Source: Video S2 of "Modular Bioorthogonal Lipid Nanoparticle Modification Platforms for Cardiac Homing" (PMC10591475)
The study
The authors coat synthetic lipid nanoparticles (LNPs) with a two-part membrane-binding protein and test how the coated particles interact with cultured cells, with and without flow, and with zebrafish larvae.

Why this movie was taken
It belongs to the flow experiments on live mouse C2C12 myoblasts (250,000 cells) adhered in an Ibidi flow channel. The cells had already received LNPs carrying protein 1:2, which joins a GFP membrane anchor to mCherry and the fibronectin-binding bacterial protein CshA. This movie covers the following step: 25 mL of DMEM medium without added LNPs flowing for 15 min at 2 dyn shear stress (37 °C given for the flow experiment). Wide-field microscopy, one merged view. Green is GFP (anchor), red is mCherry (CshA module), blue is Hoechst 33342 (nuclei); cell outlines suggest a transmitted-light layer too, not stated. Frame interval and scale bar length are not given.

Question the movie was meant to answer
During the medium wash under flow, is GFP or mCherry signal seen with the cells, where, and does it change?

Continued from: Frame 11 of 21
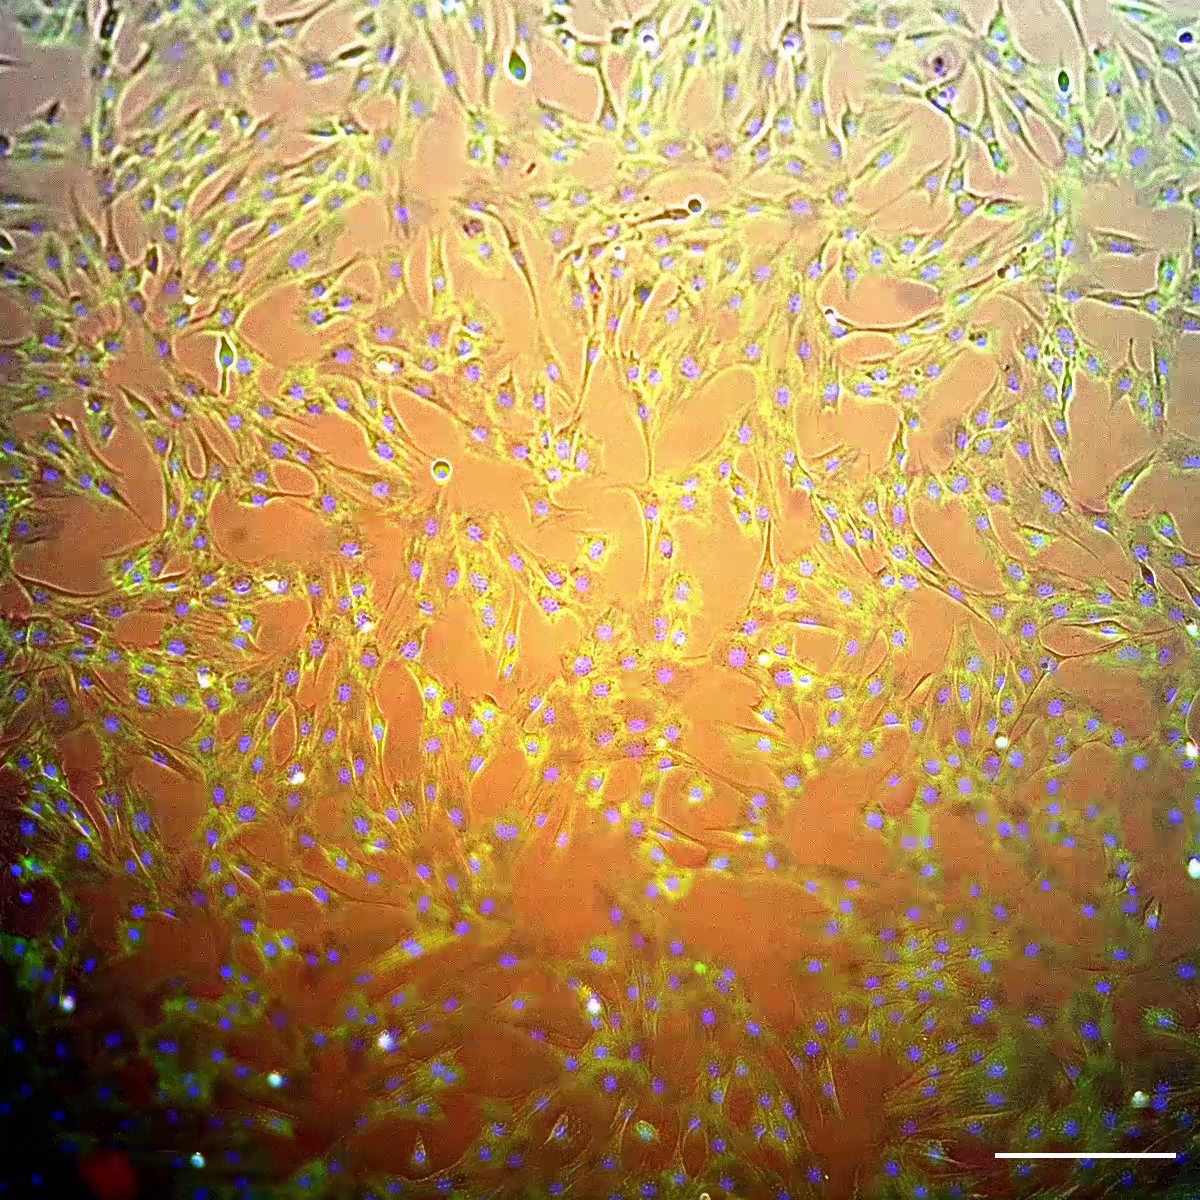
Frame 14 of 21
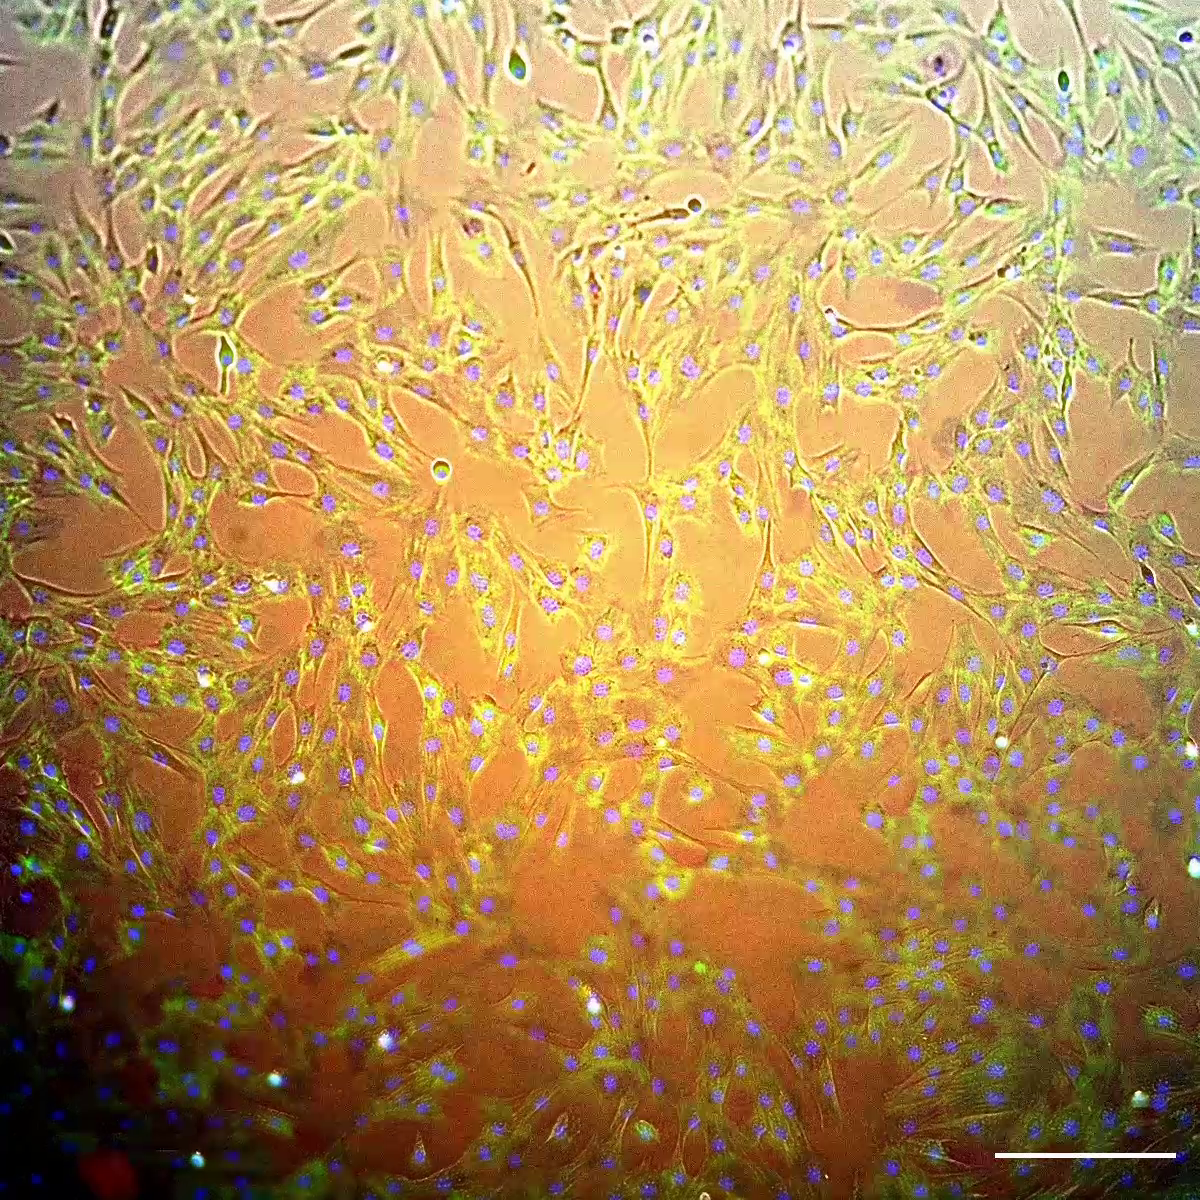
The myoblasts and their cell-associated GFP anchor signal stay essentially unchanged, so this interval shows no detachment, further clear retraction or measurable particle loss. The same thin processes still bridge neighbouring cells, and the nuclei keep their spacing. The finer grain over cells and floor alike is an image-quality change, not protein redistribution.

Two kinds of bright body add some detail. A compact GFP-bright spot beside the bare floor, near the lower myoblasts, has stayed in place, so it is held by a cell or the floor rather than drifting in the medium. It could be a clump of particles, but cell debris is also possible, and the broad mCherry signal hides whether CshA is there too. The persistent whitish bodies are bright in several channels at once, which fits rounded or dying cells, whose compact shape and autofluorescence raise every signal. They are therefore poor evidence for specific particle binding.

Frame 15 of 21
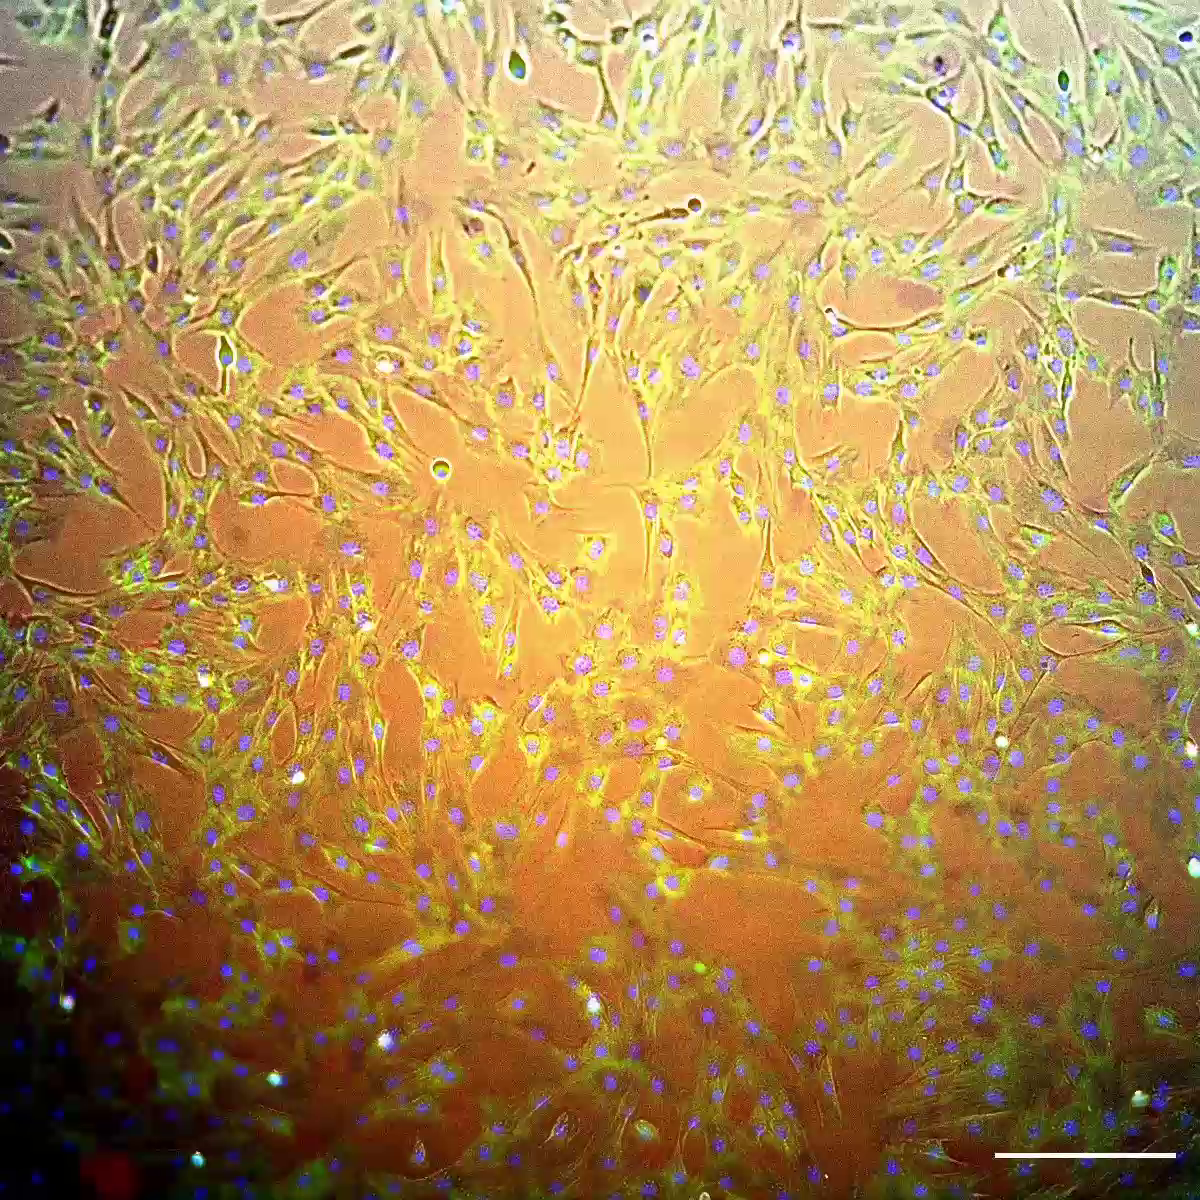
The myoblasts and their protein signals show no real change over this short interval. The same processes span the gaps, the nuclei keep their spacing, and the GFP anchor signal still follows the cell bodies. The slight dimming and softer detail affect cells and bare floor together, so they do not report particle loss. Since the first frame, the GFP excess of cells over nearby floor has stayed within about a tenth, a drift small enough for image quality to cause.

The steady GFP also bears on uptake, though weakly. Common GFP variants dim in acidic compartments, while mCherry tolerates acid well, so a large shift of particles into late endosomes or lysosomes should lower GFP on the cells while mCherry stays. No large fall has occurred. That would fit particles remaining at the surface or in mildly acidic vesicles, or trafficking too slow to register here. Autofluorescence could also hide a modest loss, and the diffuse mCherry signal prevents a useful comparison within individual cells.

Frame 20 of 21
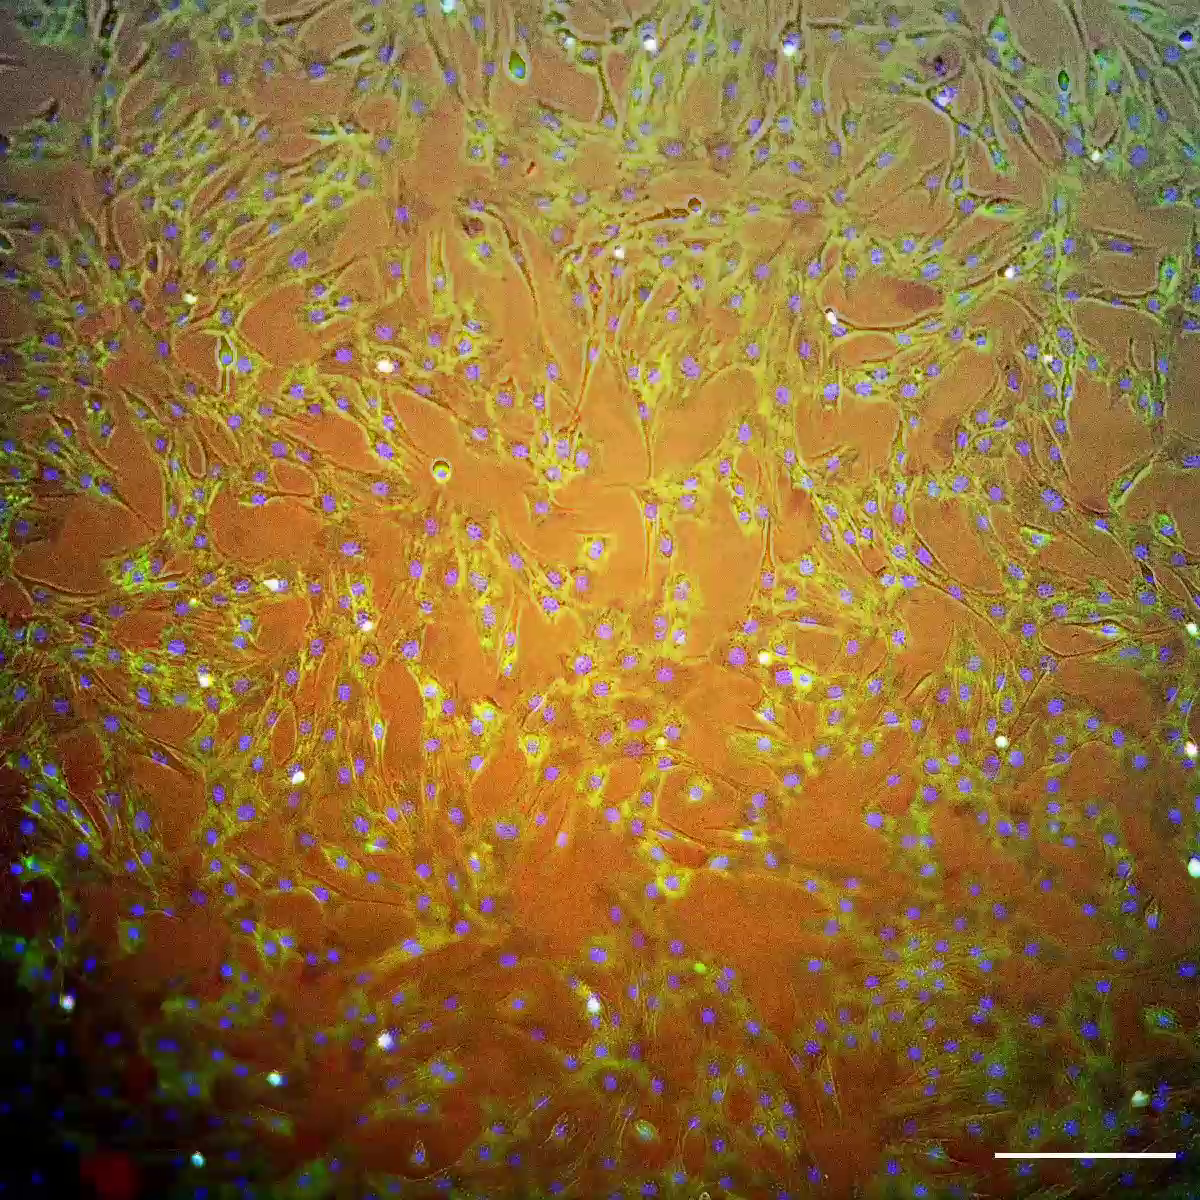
The myoblasts stay attached in the same arrangement, with nuclei, thin processes and rounded cells all in place, so the sudden dimming just before this frame is not detachment or washout. All three channels lose the same amount in a single step, and the loss is greatest where transmitted light was strongest and nearly absent where it was weakest. No release of one protein could do that, so part of the transmitted-light layer has been taken out of the merged view. Before the dimming, the picture repeats almost exactly for several frames, so that stretch adds little evidence for lasting attachment.

The change makes the fluorescence easier to judge. In the formerly overexposed cells, GFP anchor signal still follows cell bodies and the regions around nuclei, so pale cell edges do not explain it all, although autofluorescence still could contribute. The compact bright bodies now standing out there were probably unmasked rather than newly bound, since several were already faintly visible. The remaining mCherry signal is still broad and does not show CshA retention on cells.

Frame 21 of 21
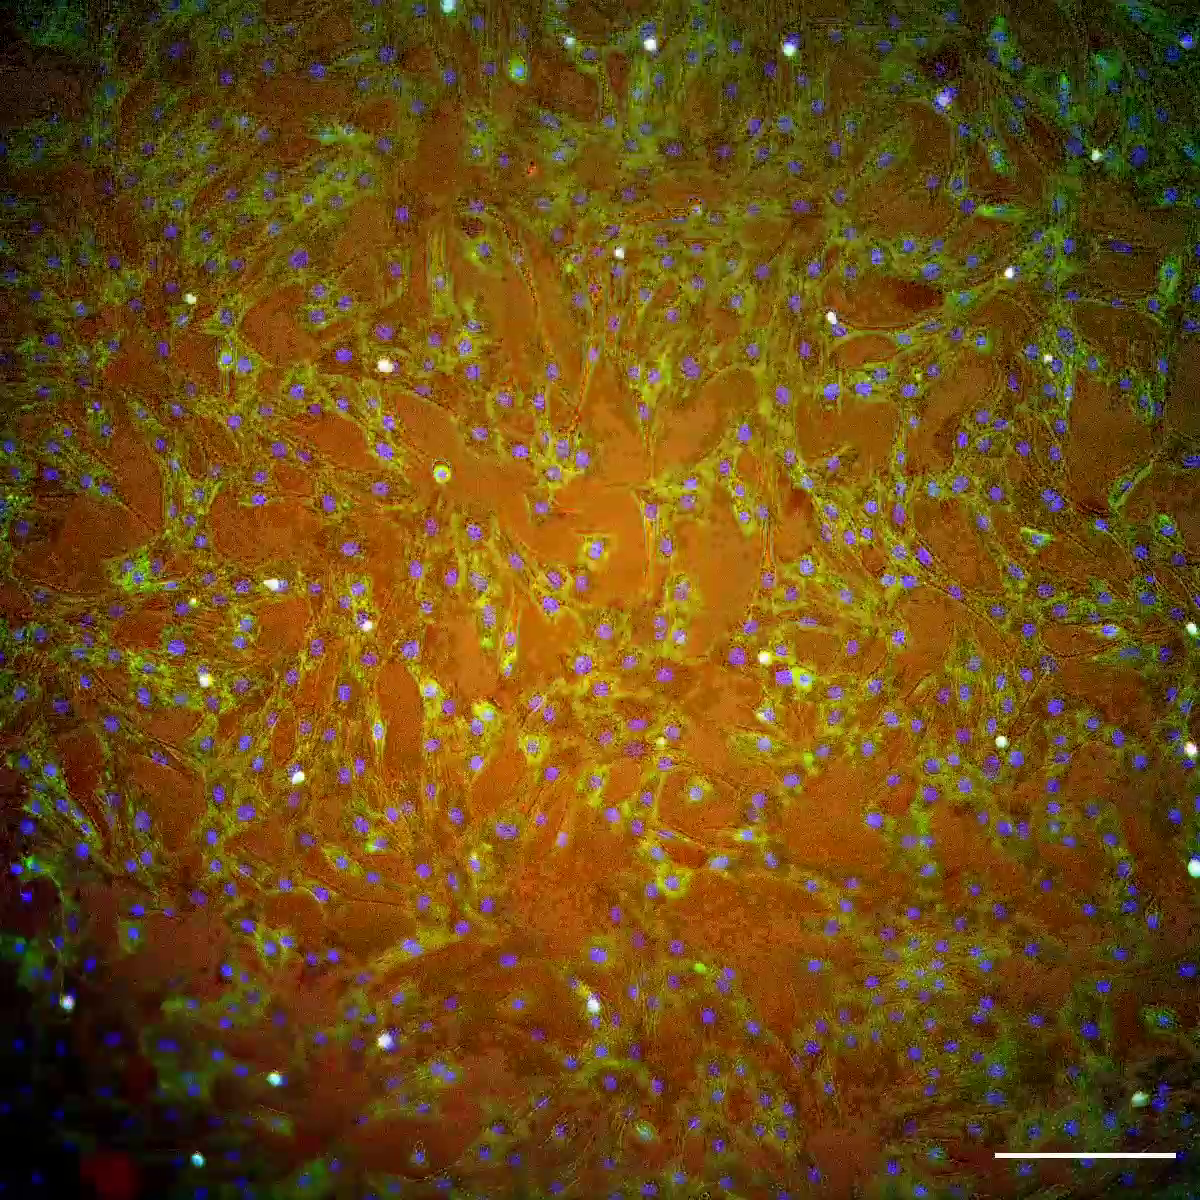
The myoblasts remain attached with their nuclei in the same arrangement, and GFP anchor signal still marks their bodies and perinuclear regions at the end of the movie. The pale and dark cell edges fade further, most strongly near the upper margin. This second loss matches the first in size and pattern, so the rest of the transmitted light has been removed rather than cells retracting.

With that light mostly gone, the two markers part company. GFP is about a fifth stronger around nuclei than in the spaces between cells, which fits particles held at the surface or taken up, although without untreated cells autofluorescence cannot be excluded. mCherry is no stronger around nuclei than between cells. Several compact bodies stay bright in multiple channels, as expected of dying cells or debris that bind dye and protein nonspecifically.

The broad mCherry signal survives over bare floor but nearly vanishes in the poorly lit corner, so a uniform camera offset cannot be its main source. The darker floor patch among the upper myoblasts has about a quarter less mCherry signal and less than half the GFP signal of floor beside it. That sharp difference fits protein stuck unevenly to the floor, with medium or stray light probably adding to it. Cell-specific CshA retention remains unproven.

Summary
Myoblasts grip the channel floor through integrins and matrix. In this design, CshA should hold particles to fibronectin on and around the cells while the GFP anchor reports the particle coat, so particle-free flow tests how well that attachment lasts. No frame interval is given, so times are frame numbers within a nominal 15-minute wash.

The myoblasts stayed attached throughout, and nearly all nuclei moved less than about a tenth of a nuclear width relative to one another. A few cells remodelled locally between frames 1 and 10: most clearly, one near the middle drew in a flat edge, and GFP left the vacated floor while mCherry signal there hardly changed. GFP otherwise stayed on cell bodies and around nuclei, and mCherry stayed broad over cells and bare floor. Frames 15 to 19 are nearly repeats. The dimming at frames 20 and 21 is removal of the transmitted-light layer from the merged view, not detachment or particle washout. The shear is probably too weak to pull off spread cells or firmly bound particles. Slow unbinding or earlier uptake could both account for lasting GFP.

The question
The movie answers this partly. GFP signal is seen with the cells throughout, over their bodies and around nuclei. Its excess over nearby floor stays within about a tenth from frame 1 to frame 19, so a large loss is excluded over the frames shown, while a small one could hide in image-quality changes. Frame 21, free of most transmitted light, shows the pattern best. Autofluorescence is not excluded without untreated cells. mCherry signal is present in every frame but is no stronger around nuclei than between cells, and it shows no clear decline; retention on cells cannot be judged against that background. No streaks of passing bright material appear, unlike two companion flow movies. The movie cannot separate surface from internal particles, or show that fibronectin binding holds them.

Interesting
1. Cells differ in GFP: in frame 21 the signal around most nuclei ranges from about 0.8 to 1.4 times the local average. They may carry more fibronectin, take up more particles, or simply be thicker; the mCherry channel varies partly in step, which favours thickness or optics for some of it. Confidence that they differ is moderate. Fibronectin staining, a membrane dye and untreated controls, measured cell by cell, would test this.

2. An enclosed gap among the upper myoblasts holds a sharply bordered patch of darker floor beside a slightly retracting cell edge. In frame 21 it has about a quarter less mCherry and less than half the GFP signal of neighbouring floor. It may be the footprint of a cell that shielded the floor during particle loading, or floor that a cell cleared. Either would mean that some protein sticks to the floor itself. Confidence in the patch is high, in its cause low. Adding particles to floor with and without cells, and staining fibronectin, would test this.

3. Compact bodies bright in several channels, including Hoechst, stayed in place throughout. They may be dying cells with condensed chromatin that still stick to neighbours or matrix, and could take up particles nonspecifically. Confidence that they persist is high; that they are dying is moderate. Annexin V and a membrane-impermeant dye, with particles lacking CshA, would test both ideas. A separate rod-like body among the upper myoblasts looks mCherry-rich in frame 21, but it is dark in transmitted light from the start, so debris is more likely than separated protein modules.

